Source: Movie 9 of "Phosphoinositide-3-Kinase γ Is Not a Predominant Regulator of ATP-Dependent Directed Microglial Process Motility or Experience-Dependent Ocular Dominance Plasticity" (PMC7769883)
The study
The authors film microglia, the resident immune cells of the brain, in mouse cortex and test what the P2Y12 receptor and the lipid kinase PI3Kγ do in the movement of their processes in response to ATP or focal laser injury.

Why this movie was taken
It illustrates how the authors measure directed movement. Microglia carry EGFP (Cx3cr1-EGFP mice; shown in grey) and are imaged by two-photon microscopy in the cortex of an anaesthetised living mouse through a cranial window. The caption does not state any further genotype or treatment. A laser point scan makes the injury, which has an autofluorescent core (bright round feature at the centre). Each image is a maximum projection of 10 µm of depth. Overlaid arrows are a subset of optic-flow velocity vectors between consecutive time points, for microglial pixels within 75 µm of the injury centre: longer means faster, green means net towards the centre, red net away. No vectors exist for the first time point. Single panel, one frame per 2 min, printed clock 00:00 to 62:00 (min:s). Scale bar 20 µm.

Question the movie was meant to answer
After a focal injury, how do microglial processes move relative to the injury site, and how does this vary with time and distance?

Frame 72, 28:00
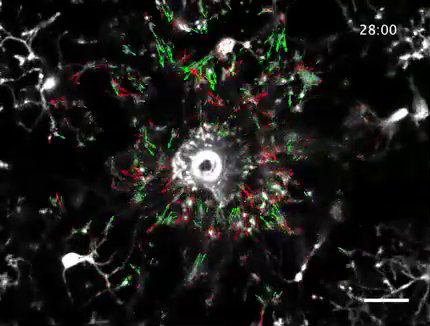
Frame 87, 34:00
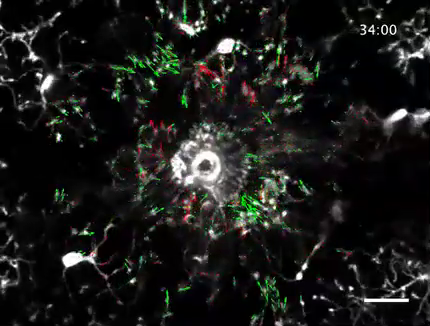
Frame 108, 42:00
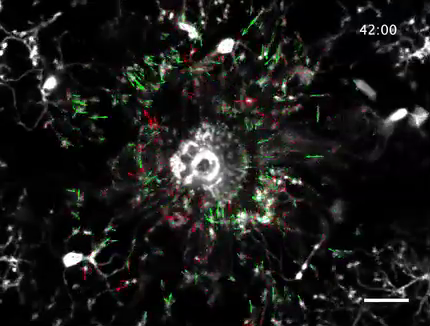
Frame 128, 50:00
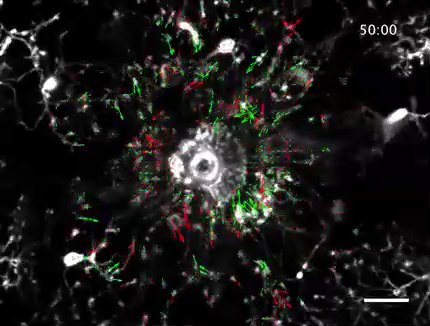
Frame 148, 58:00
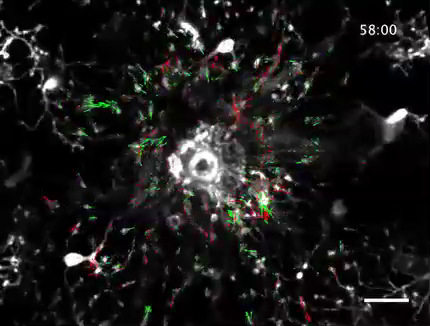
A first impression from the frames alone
A faint cap with a scalloped, radially spoked rim spreads outward while process tips move inward. Seen: the slower flank never gains the coarse bright clumps of the faster flank. Dim material fills in instead, its outer limit moving from about 14 µm at 24:00 to roughly 17-20 µm between 34:00 and 50:00. Its edge is nearly circular and carries regularly spaced puncta and short radial spokes. Inference: it could be a palisade of very fine microglial endings or thin lamellae, EGFP released from damaged processes, or autofluorescent debris whose spread is limited by arriving tips. The notes mention faint material but do not explain its regular rim or outward spread.

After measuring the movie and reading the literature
Ring around brain injury stays put, then fills
In one laser wound, the faint scalloped cap did not spread outward from 24 to 50 minutes: its edge, where incoming microglial tips had stopped, stayed about 20 µm from the wound centre while the space behind it brightened, which can look like spreading.

A laser burn in mouse cortex draws microglial processes in from all sides. The first reader noticed that one flank gains a dim, round cap with a beaded rim instead of bright clumps, and that it seemed to spread outward while tips moved inward.

What this cannot settle comes first. There is one control lesion, one green channel, a 10 µm projection and no EGFP-negative tissue, so what the dim material is remains untested. Movie 9 is the control panel of Movie 8 with arrows added, so the two are one recording.

The cap and beaded rim are real. The spread, as described, is not. Tips move inward and settle about 20 µm from the core at 20-26 min. From 24 to 50 min the edge averages 20.0 µm with a slope indistinguishable from zero, and from a fixed point it moves inward because the core drifts about 3 µm. A second measure, the rim's curvature peak, is equally still, and the arrow-stripped copy agrees. Some results go the other way: 3 of 7 sectors drift outward slightly, the edge creeps out by up to 1 µm after 52 min, and a search starting at 13 µm picks up the core halo and gives a small outward slope. None approaches the reported 3-6 µm.

What changes most is brightness behind the rim, which halves until 16 min and then doubles by 60 min while distant tissue stays constant. A fixed-brightness contour therefore runs from about 14 to 20 µm, matching the reader's numbers. That the reader followed such a contour is inference. Regular spacing of the beads is not shown: their autocorrelation is far below simulated regular spacing and within the random range.

The two knockout lesions, one each, fit an arrested microglial front. In the PI3Kγ knockout, tips form a ring, the inside brightens and the ring does not grow. In the P2Y12 knockout, tips hang back and only a fading halo is seen. The latter argues only weakly against leaked EGFP, since few processes lay near that burn.

The paper already plots the plateau of convergence near 30 min across 11 control mice, and its debris note fits the early fading. The nearest other paper opened, PMC7798195, reports damage completely surrounded by pseudopodia. I conclude, at about 75%, that this is ordinary containment that stopped further out on one flank. A two-step closure, halting first and filling later, stays possible at about 8%.

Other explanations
1. EGFP leaking from damaged processes, about 8%. For: diffuse interior. Against: halo fades 0-16 min, rise follows arrival, no rise in the single EGFP-positive P2Y12 KO lesion; but that lesion had few processes nearby to leak, so it is weak evidence.
2. Autofluorescent debris held in by tips, about 8%. For: Methods mention fluorescent debris near the core. Against: early halo shrinks, and the edge does not travel outward in 24-50 min. Not excluded for the fill.
3. Focus, drift or gain behind the brightening, about 6%. For: core drifts 3.3 µm; acquisition break at 32 min. Against: no step across 32 min (9-13 µm: 81, 79) and the far field is flat. Local depth change is not excluded.
4. Real slow outward growth, about 3% as the main explanation. For: late creep and 3 of 7 sectors. Against: near-zero median slope and inward motion in the fixed frame for 24-50 min.

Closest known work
Nearest opened besides the source: PMC7798195. Same: after infrared laser damage, processes extend and the site is completely surrounded by pseudopodia within minutes. Differs: hippocampal slice culture, no standoff radius or later filling in the passages read. What is left as new: only the fixed standoff on one flank and the slow fill behind it. Source PMC7769883 (opened): same lesion, convergence and plateau. PMC9304177 (opened): laser-lesion chemotaxis in slices and in vivo; cites Hines 2009, titled 'Microglia processes block the spread of damage in the brain', which I did not open. PMC13476746 (opened): lesion migration over 72 h. PMC4424843 (opened): calcium; no passage on a rim. Davalos 2005 and Nimmerjahn 2005 not opened; that they describe containment is recalled, not checked.

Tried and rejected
Automatic hole finder failed; replaced by a local tracker. A single mean-profile edge was pinned to the core slope; replaced by 15-degree sectors. Search floor varied, 13-17 µm: 13 µm is contaminated by the halo. Core drift as the cause of spread: rejected, fixed-frame edge moves inward. Global gain as the cause of brightening: not supported, far field flat. Core pulled sideways by microglia: not pursued, the P2Y12 KO core shifts by a similar amount.

